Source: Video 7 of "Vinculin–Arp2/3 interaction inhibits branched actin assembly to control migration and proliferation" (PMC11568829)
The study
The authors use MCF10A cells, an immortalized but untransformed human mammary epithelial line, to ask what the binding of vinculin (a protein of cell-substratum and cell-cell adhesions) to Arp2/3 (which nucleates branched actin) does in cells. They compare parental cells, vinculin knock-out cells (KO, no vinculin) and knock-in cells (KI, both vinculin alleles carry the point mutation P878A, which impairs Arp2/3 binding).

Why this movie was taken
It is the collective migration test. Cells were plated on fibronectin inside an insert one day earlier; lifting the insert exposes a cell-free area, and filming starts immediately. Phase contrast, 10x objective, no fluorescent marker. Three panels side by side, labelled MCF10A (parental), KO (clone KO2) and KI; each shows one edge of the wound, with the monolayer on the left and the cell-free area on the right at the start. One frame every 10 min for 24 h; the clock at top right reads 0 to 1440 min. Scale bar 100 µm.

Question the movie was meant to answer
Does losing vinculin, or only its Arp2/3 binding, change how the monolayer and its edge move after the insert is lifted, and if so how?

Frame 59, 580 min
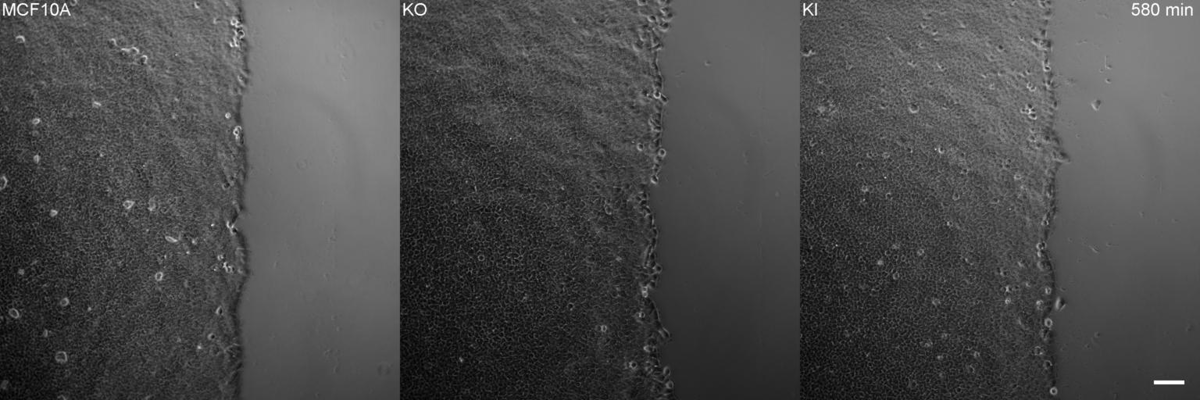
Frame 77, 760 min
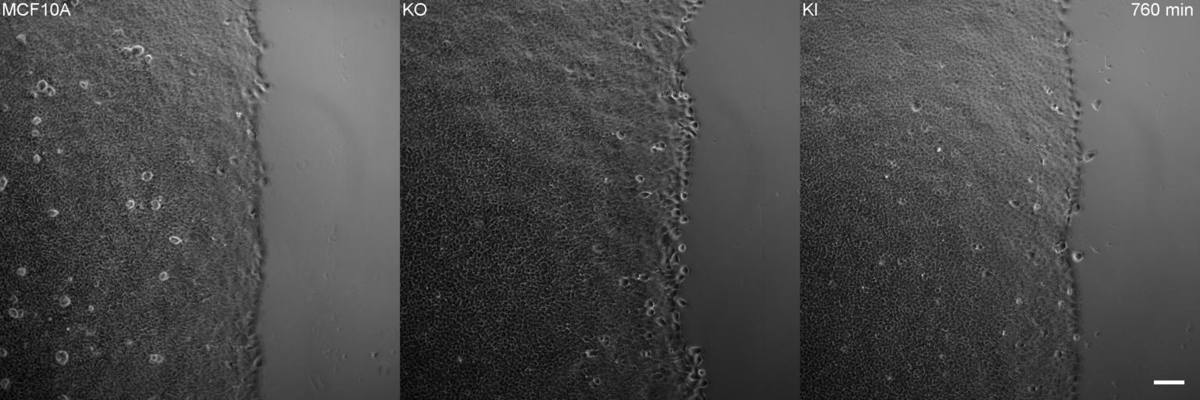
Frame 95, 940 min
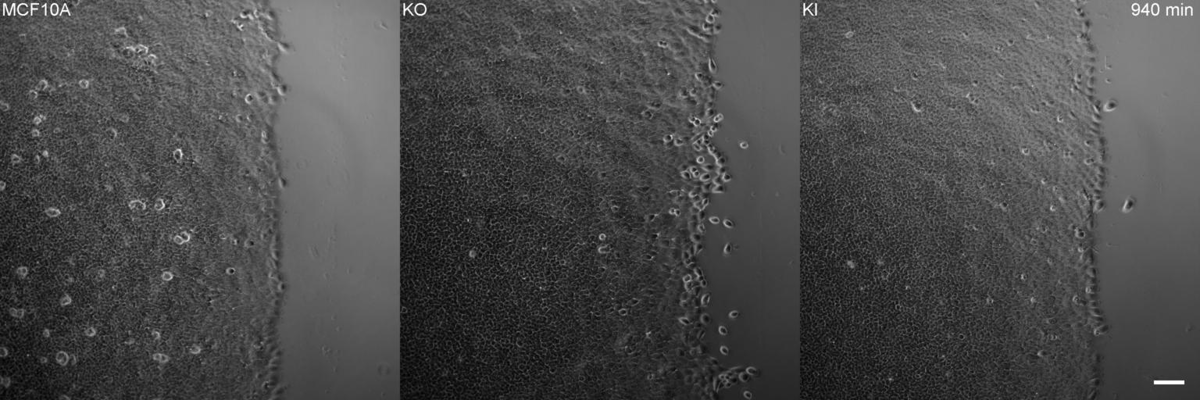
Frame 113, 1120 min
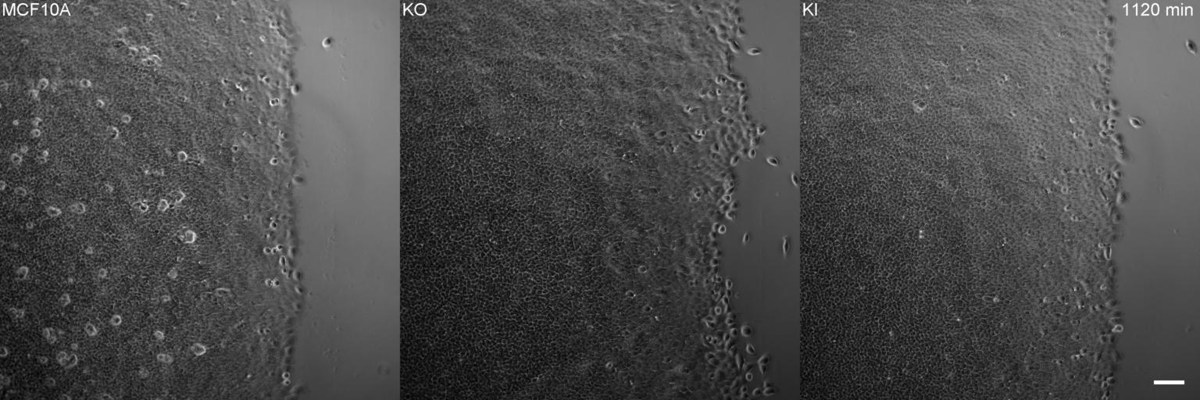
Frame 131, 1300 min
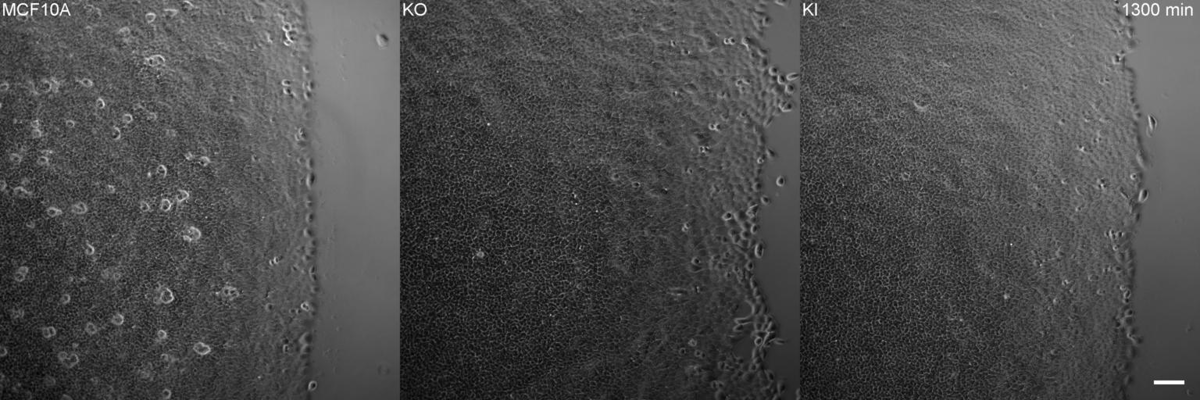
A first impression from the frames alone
Persistent refractile rings accumulate in the slow parental interior and are rare in both vinculin mutants. Frames: large refractile rings are few early, clear by about 490-760 min, and number dozens by 1440 min in the parental sheet. KO and KI interiors stay almost free of them. They last for hours, so they are not ordinary mitotic cells. They lie in the slow interior and are nearly absent from the mobile band behind the front. Inference: they may be live-cell extrusions, cell mounds, vacuoles or fluid blisters that form where crowding is not relieved. KO and KI interiors move more and may relieve it. Alternatively, vinculin and its Arp2/3 binding may be needed directly to form them. Established knowledge: MCF10A cells are generally considered poor at forming tight junctions, so true fluid domes would be unexpected. The background predicts none of this.

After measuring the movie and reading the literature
Long-lasting bright rings keep forming in parental sheet
In one filmed field of each kind, the normal breast-cell sheet behind a healing wound kept making bright rings, two to three cells wide, that last for hours, whereas the two vinculin-mutant sheets made similar rings in the first six hours and then almost stopped.

The decisive test, replicate fields, cannot be run: the movie gives one field per genotype, and none of three other movies opened has a confluent sheet. What follows is true of three fields, not yet of three genotypes.

In the parental field, rings build up behind the moving band. Interior detections go from 15 to 40, while KO goes from 20 to 1 and KI from 9 to 25 to 1. Rings lasting six hours or more number 51, 11 and 14. At 400-567 µm behind the front in the last six hours the densities are 61, 13 and 7 per mm2. At 250-400 µm they are 24, 17 and 5, so parental and KO hardly differ there.

The first reader's 'almost free' is too strong. In the first six hours persistent rings number 24, 22 and 15 in parental, KO and KI, including those already present. Afterwards 73 more appear in the parental field, against 8 and 7. The mutants stop making them; they do not lack them.

What the rings are is not settled. Of 70 parental births, 55 have no bright object at the site 1-3 h before, though faint brightness is common. They rise and fade in place over about 1.5 h, reach a median maximum of 37 µm, and drift with the sheet. That fits a small blister or mound. But only 49% of 92 tracks grow by over 20%, 16% shrink, and the starting size (23 µm) would suit one rounded cell; extruded cells attached on top fit about as well. Phase contrast at 3.3 µm per pixel cannot decide.

The proposed cause, crowding not relieved in a slow parental interior, is not supported as stated. Deep in the sheet late speeds are alike (1.0, 1.2, 0.9 µm/h), and a rough density proxy is not higher in parental. Against this reading, both mutants move faster there in the first six hours, and KO stays faster nearer the front. The paper's lower parental saturation density allows a lower crowding threshold, untested.

Fig 6, the figure of this experiment, plots edge and velocity only; searched text and review file do not mention rings. Fig S9, fixed four-day cultures, shows no clear ring field in parental cells and bright blobs in KI, which counts against a robust trait unless washing removed them. Domes and crowding extrusion are known (abstracts); a vinculin link was not found. A peculiarity of this parental culture is the likeliest explanation of the difference. The authors' two other repeats would settle it.

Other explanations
1. Extruded live or dead cells on top that attach, cluster or flatten (about 40%, equal to the best guess). For: compact 20-25 µm starts, clusters and granules, 15 of 70 births after a bright object. Against: gradual in-place appearance and fading, drift with the sheet, median 400 min; attached overlying cells could still do all this.
2. Vacuolated or cell-in-cell giant cells (about 12%). For: inner holes in some. Against: nothing decisive; nuclei are not resolved.
3. Mitotic rounding (<3%). Against: lifetimes; brief 20-60 min tracks number 359 parental, 367 KO, 506 KI, though these also include noise.
4. Display, focus or detector artefact (<5%). Against: local normalisation, early rings found in all panels, interior contrast 0.18-0.23 in all at the end.
5. First reader's cause: crowding unrelieved because the parental interior moves less. Not supported as stated. Deep speed (x 0-100 px) in the last 6 h is 1.0/1.2/0.9 µm/h (parental/KO/KI), and the density proxy is not higher in parental (3627/4176/4440 minima per mm2). Partly for it: in the first 6 h both mutants move faster there (2.3 and 2.1 against 1.4), and at x 100-220 px KO stays faster to the end (3.2 against 1.9; 6.4 against 4.5). Fixed bands lie at different distances from each front; the density proxy is rough and rings disturb it. A lower parental crowding threshold (Fig 8A) remains possible, untested.

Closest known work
Nearest opened: PMC11568829 (source; passages): same movie, and mutants tolerate higher density; no rings in the passages and searches made.
PMC12884785 (passages opened): MCF10A wound assays with knock-outs; same assay, other genes; passages returned do not mention rings.
PMC4493126 (word search only): MCF10A model; no match for dome, multilayer, confluen, vacuol.
Not opened, abstracts only: PMC10690596 (fluid domes in confluent epithelia) and PMC12571905 (crowding extrudes live cells) are the nearest in kind.
Left as new, if it replicates: the continuing appearance of long-lived rings in parental sheets and its near stop after about 6 h in both vinculin mutants. Searches found no such report, but cover openly licensed titles and abstracts only.

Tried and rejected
Brightness-threshold detector and texture front finder discarded: front saturated at the frame edge. First ring filter gave no output, rebuilt. Spectral-peak cell spacing unstable (12-60 µm), so only centroid and minima count are used, as rough proxies. First drift run crashed, redone. The last KO front position was set by hand (388 px) because the front reaches the frame edge. No manual validation count of detections was made beyond the overlay. Rejected: mitosis, display scaling, 'mutants ring-free throughout', and simple lack of interior motion as the cause.

